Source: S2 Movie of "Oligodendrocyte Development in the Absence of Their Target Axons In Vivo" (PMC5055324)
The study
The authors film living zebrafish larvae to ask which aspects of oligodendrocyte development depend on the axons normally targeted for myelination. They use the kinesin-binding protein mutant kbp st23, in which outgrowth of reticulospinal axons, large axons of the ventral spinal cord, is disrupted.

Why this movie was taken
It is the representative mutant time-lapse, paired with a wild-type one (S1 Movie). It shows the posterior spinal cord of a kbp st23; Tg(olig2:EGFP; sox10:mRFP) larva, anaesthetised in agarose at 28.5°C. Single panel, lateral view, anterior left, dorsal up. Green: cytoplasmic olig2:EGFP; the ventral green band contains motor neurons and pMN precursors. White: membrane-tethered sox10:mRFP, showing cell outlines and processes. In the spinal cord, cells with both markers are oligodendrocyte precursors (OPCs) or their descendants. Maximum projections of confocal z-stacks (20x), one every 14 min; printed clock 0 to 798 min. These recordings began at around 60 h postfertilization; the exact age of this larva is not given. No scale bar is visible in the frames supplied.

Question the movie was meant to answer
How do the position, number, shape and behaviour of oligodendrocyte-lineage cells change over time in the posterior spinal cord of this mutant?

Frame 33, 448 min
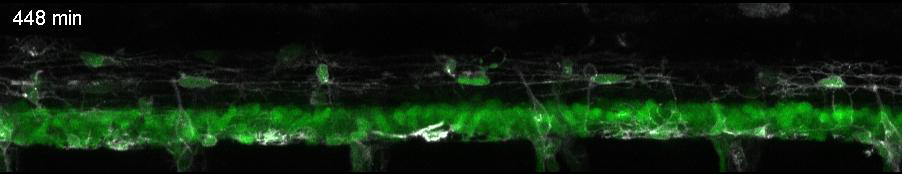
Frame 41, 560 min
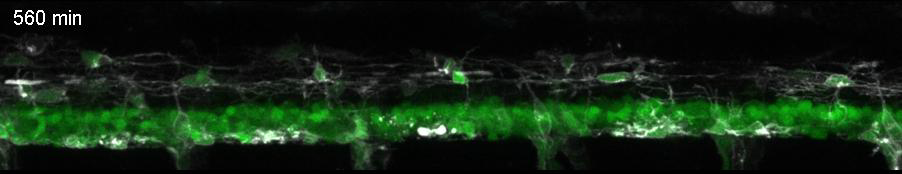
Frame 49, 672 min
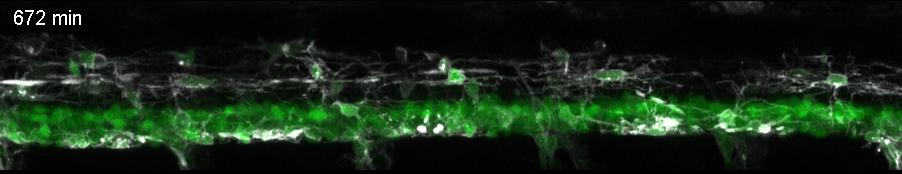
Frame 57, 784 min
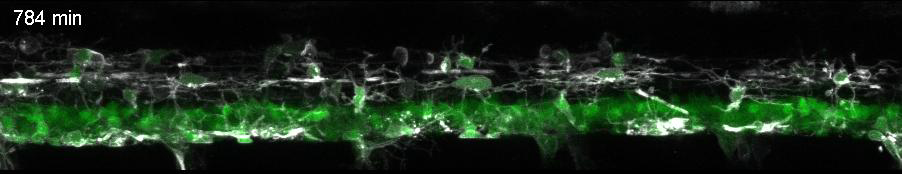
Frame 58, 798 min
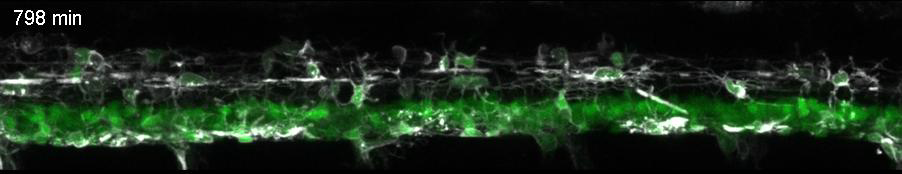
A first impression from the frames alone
Membrane hoops round cell-body-sized spaces, possibly early wrapping of neuronal somata. Seen: mRFP-labelled membrane curves round soma-sized, EGFP-negative spaces from about 546 min. More hoops appear by 700-714 min and several persist to the end. Known: oligodendrocytes in this mutant wrap neuronal cell bodies at 4 days (PMC5912901). Inference: mistargeting may begin within hours of first differentiation, alongside the first straight segments, rather than as late overflow once axons are used up. A projection could also make hoops from reporter-expressing neurons or overlapping processes.

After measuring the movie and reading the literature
Membrane cups beside young myelin-making cells
In one fish larva lacking many of its usual target axons, one young insulating cell seems to curl membrane around a neighbouring cell-sized space as the first straight segments form, matching what the same laboratory reported for this mutant in 2018.

The decisive tests could not be run: no z-slices, no neuronal marker, no stage-matched wild type, no second clear mutant. What follows concerns five objects in one larva.

Oligodendrocytes normally wrap axons and spare cell bodies. The first reader saw membrane hoops round soma-sized gaps in the dorsal cord of a mutant short of large axons, and suggested that wrapping of cell bodies begins with the first sheaths.

The observation is partly confirmed. Three of five objects (anterior, posterior, and one at x 345) become closed rims beyond what random dorsal positions give at the last frame; two mid-cord crescents are visible but no more ring-like than chance. Chance is not small: median coverage at random positions rises from 0.43 to 0.57 as processes thicken.

Only one object is seen to come from a lineage cell. Anteriorly, a curved process leaves an EGFP-positive cell at frames 28-36 and is a cup by about frame 40. Coverage climbs from 0.25 at 434 min to 0.75 at 546 min and 1.00 at 798 min. A nearby straight segment brightens from 37 to 109 over frames 32-40, so cup and segment form in the same hours.

Several results cut against a wider claim. The posterior space was framed by ordinary processes long before it closed. The x 345 space closed only at the end. A mid-cord crescent began as a filled patch whose interior kept rising, and a filled disc nearby appeared de novo, as newly visible reporter neurons might. Brightening does not separate glia from neurons, because the control-neuron box brightened too. Automated counts changed direction with threshold.

I give about 0.6 to cupping of a cell body by the anterior cell, and 0.35-0.4 to each other object. That the enclosed space is a neuron, that the membrane is myelin, and that axon shortage is the cause are untested here. S3's left panel is the same larva. Wild type shows no comparable closed cup by eye, but its dorsal cells are less advanced, 0.15% bright pixels against 2.32%, so genotype cannot be credited.

The source text passages searched do not mention hoops, although Fig 9C's 588-minute panel shows the mid-cord crescents. The biology is already in print: the same laboratory's 2018 paper on this allele shows wrapped neurons with a marker and electron microscopy, and states that wrapping occurs concomitantly with normal sheath formation. What remains is one earlier, frame-level example.

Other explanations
(a) Reporter-neuron plasma membrane: about 0.15 for A, about 0.4 for B and C2. FOR: reporter neurons make rings in both genotypes (x 590 from frame 1; wild type; Fig 7B), a filled disc appears de novo at x 408 (box brightness 14 at frame 32, 52 at frame 44), and B begins as a filled patch whose interior keeps rising. Brightening does not discriminate: the control-neuron box also rose, 65 to 186, though contaminated by neighbours. AGAINST for A: grows from an EGFP+ cell, starts as an arc; for B: strongly one-sided rim.
(b) Projection of processes: about 0.25 for A, about 0.5 or more for D and F. FOR: random positions reach median cover 0.57 at frame 58; D was framed by ordinary processes well before closing (cover 0.64 at frame 36). AGAINST for A: smooth single edge, held from frame 40 to 58.
(c) Dying cell or debris: unlikely; the marked death is ventral and the dorsal cups did not fragment by eye.
(d) Frozen frames: rejected, minimum frame difference 3.54.

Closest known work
PMC5912901 (opened), Almeida et al. 2018, same first author and st23 allele: time-lapse of mutants 'revealed that the wrapping of cell bodies occurs concomitantly with the formation of normal sheaths' (its Movie S2, which I could not view); wrapped neurons shown with a neuronal reporter and EM; 78 profiles in 11 mutants against 13 in 10 wild-types at 4 dpf; increased in anterior and posterior cord. Same: phenomenon, mutant and timing inference. Differs: only a frame-level onset for one posterior cup in a movie begun near 60 hpf. That is all that is left as new.
PMC6912162 (passages read): nfascb-depleted cells wrap cell bodies in the same period as axons; different cause.
PMC9929266 (passages read): domoic acid, circular membranes round neurons at 5 dpf; different cause.
PMC6805957 (abstract only): adhesion mutants, myelin around neuronal cell bodies.

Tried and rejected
Random-position test: A, D and F pass at frame 58; B and C2 fail; F fails at frames 40 and 50; D misses 0.05 at frame 40. My earlier claim that the mid-cord crescents were well supported is withdrawn. Brightening as a discriminator: rejected, the control-neuron box brightened too. Blind ring counts: with a fixed threshold, 14 in the mutant at frame 58 and 3 in wild type at frame 64; with a noise-scaled threshold, 30 at frame 2 falling to 5 at frame 58 in the mutant and 14 at frame 58 in wild type, the opposite direction; counts depend on mesh density and threshold, so no excess is claimed. A parallel run gave no output. S3 left panel rejected as a replicate; wild type rejected as a clean negative.

